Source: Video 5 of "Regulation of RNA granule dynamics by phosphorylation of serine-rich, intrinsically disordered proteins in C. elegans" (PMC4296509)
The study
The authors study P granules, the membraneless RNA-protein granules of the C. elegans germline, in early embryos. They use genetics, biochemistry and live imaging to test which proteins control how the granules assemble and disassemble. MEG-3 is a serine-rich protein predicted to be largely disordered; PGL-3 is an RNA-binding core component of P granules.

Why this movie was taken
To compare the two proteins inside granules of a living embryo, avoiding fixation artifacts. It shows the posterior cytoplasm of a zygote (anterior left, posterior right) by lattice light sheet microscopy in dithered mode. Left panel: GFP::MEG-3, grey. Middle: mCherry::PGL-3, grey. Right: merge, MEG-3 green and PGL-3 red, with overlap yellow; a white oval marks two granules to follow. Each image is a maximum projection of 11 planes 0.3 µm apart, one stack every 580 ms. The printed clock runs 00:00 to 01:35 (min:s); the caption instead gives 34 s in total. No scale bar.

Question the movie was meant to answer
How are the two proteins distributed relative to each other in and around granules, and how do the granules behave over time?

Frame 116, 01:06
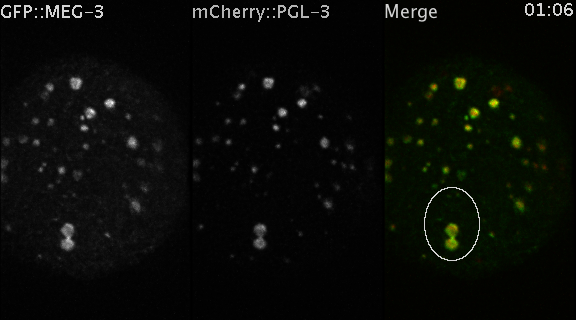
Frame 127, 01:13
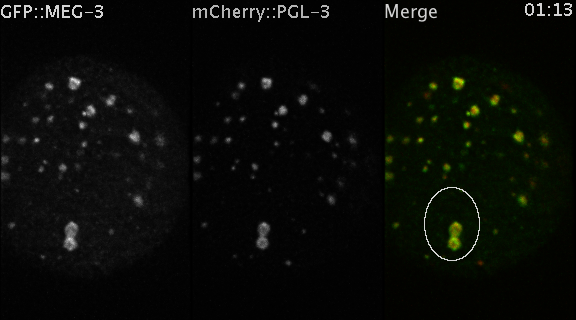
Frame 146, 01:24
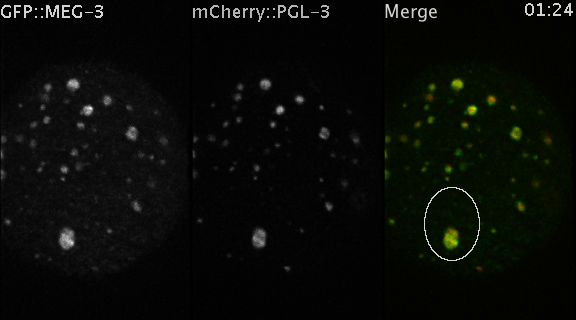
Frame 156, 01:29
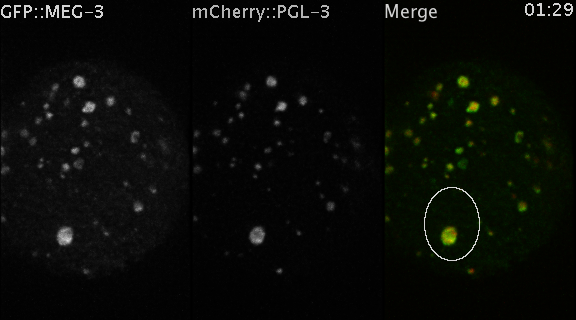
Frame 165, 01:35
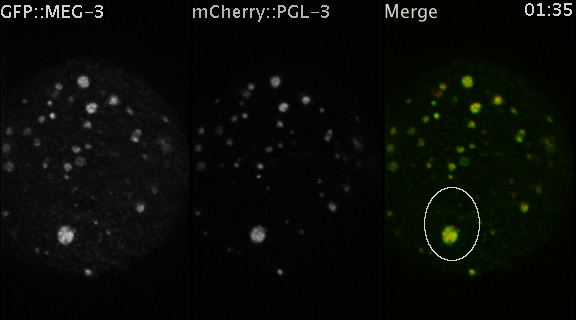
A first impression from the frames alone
A MEG-3-bright band crosses the joined granule during fusion and disperses more slowly than the waist closes. Seen: as the neck fills (about 01:15-01:18), MEG-3 forms a bright transverse band just on the lower granule's side of the junction. It is plain at 01:18, still visible at 01:21 and broken up by 01:24. PGL-3 has no matching band. Inference: MEG-3 on the facing surface may be trapped at the interface and carried inside, acting briefly like a septum that liquid PGL-3 flows around. The background predicts neither an internal MEG-3 partition nor a delay in clearing it. Later work that places slow MEG-3 clusters on the surface of PGL condensates makes this plausible, but then the band should return to the surface, and the movie does not show it doing so. A rotating bright patch, or two overlapping rims in the projection, could look the same.

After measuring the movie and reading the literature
MEG-3 bar in one fusing granule pair
In the one large fusion in this movie (1 of 1), the protein MEG-3 forms a bar across the merging droplet that lasts for some ten seconds and longer than such MEG-3-only bars in three unfused granules, but the movie cannot show whether it is a wall trapped between the droplets or just the protein's usual shifting pattern.

P granules are droplets of PGL proteins carrying a second protein, MEG-3, around and within them. The first reader saw a bright MEG-3 bar cross a fusing pair and suggested that MEG-3 had been trapped between the droplets as a temporary wall.

The limits come first. There is one resolvable large fusion (1 of 1), no raw planes for the key frames, no second fusion, and no way to mark MEG-3 on one granule before contact. Videos 4, 6 and 7 cannot supply these. The cause of the bar is therefore untested.

The bar is real. At frames 132-145 it reaches 1.2-1.4 times its surroundings in MEG-3, while PGL-3 along the same line is flat at 0.86-1.09. The waist is gone by frame 141, when the bar is near its brightest; it outlasts the waist by six to eight seconds and fades as the body rounds up.

I then asked whether unfused granules do the same. In part they do: 3 of 3 show MEG-3-selective bars as strong in single frames (18 of 165, 12 of 91 and 4 of 91 frames). But theirs are brief, with longest runs of 7, 2 and 2 frames, against 17 in the joined body. A strong bar in the unfused top granule, which I first took as a match, is shared by PGL-3 and is not one. This counts for something unusual in the fusing body, although a larger body may simply change more slowly.

Other measurements count against a wall. While the waist can be located, the bar lies about 4 pixels inside the lower granule. Frames 129-131 show no selective bar, so it is not continuous with the earlier bright cap. PGL-3 is not depleted along it. Bars in this movie generally favour the image horizontal, 74% against 40% in synthetic granules, which makes a bar on a vertically fusing pair look transverse; the bias is weaker, 40 of 69, for MEG-3-selective bars. A maximum projection cannot separate an internal sheet from a surface patch.

The paper prints the bar in Figure 5D, obvious at 82.9 s, without naming it; its text says the two proteins rearrange and never coincide, even during fusion. Its single planes start at 94.5 s, too late. Later papers put MEG-3 on the PGL surface and have it oppose coarsening, without an internal band in what I read.

I judge an ordinary but long-lived MEG-3 domain most likely (about 65%), and trapped interface material possible (about 18%).

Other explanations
1. Fusion-linked MEG-3: material on the facing surface is carried inside as a transient sheet (about 18%). For: longest-lived MEG-3-selective bar in the movie; MEG-3 is locally bright on the neck side of the lower granule from about frame 111 (profile peak mostly +3.5 to +5 px); later work puts MEG-3 on the PGL surface. Against: off the waist; one event; no selective bar at frames 129-131 (ratio 0.96-1.02), so continuity with the earlier cap is broken. No test shows it acting as a septum: PGL-3 is not depleted along it (1.06 of the rest at frames 132-145) and PGL-3 flow was not measured.

2. A surface belt or patch of MEG-3 seen face-on (about 12%). A maximum projection cannot separate belt from sheet. The off-waist position is against a belt in the groove, not against a patch rotated into view, which the first reader also raised.

3. Optical or processing texture alone (about 4%). For: the shared horizontal bias. Against: PGL-3 lacks the bar.

4. Two overlapping rims adding up (about 1%): a maximum projection does not sum signals.

5. Noise: rejected. Successive-frame pattern correlation is 0.82-0.92.

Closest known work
Nearest: PMC4296509 (source, opened). Same fusion, same bar printed in Figure 5D, with a general statement that domains rearrange and do not coincide during fusion. Left as new: only the measurements that the bar is MEG-3-selective, outlasts the waist by 6-8 s and lasts longer than selective bars in three unfused granules of this movie.

PMC8238508 (opened, selected passages): MEG-3 condensates (~100 nm) form a dense layer on PGL-3 in vitro and lie on PGL surfaces in vivo. Same surface location; the passages read contain no internal band during fusion.

PMC8758715 (opened; commentary on Folkmann 2021): MEG-3 clusters act as Pickering agents and lower PGL-3 surface tension about four-fold. Related to coalescence; no internal band. The Folkmann and Putnam 2019 papers themselves were not found in the searches and not read.

PMC8514506 (abstract opening only, not opened): shear relaxation in condensate fusion. Searches for shell material trapped during coalescence gave no direct match.

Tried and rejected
Saturation, bleaching, channel shift and noise as causes: rejected. Overlapping rims: a maximum projection does not add. Blur: puncta nearly isotropic. Grid bias of the detector: excluded by transposing and by synthetic granules. Claim that the unfused top granule at frames 8-20 shows an equivalent bar: withdrawn, because PGL-3 shares it. A check failed part-way and was replaced by a check. In a check the erosion-3 version gives joined 18 frames against 2, 3 and 3, but its lower and upper tracks share identical maxima ending at frame 82, apparently frames where the touching pair merged into one region; erosion 2 is therefore quoted. Average bar-waist offset of 5 px: dropped, waist search hit its limit after frame 139. A second large fusion was sought and none was clear. No p value: few granules, frames correlated.

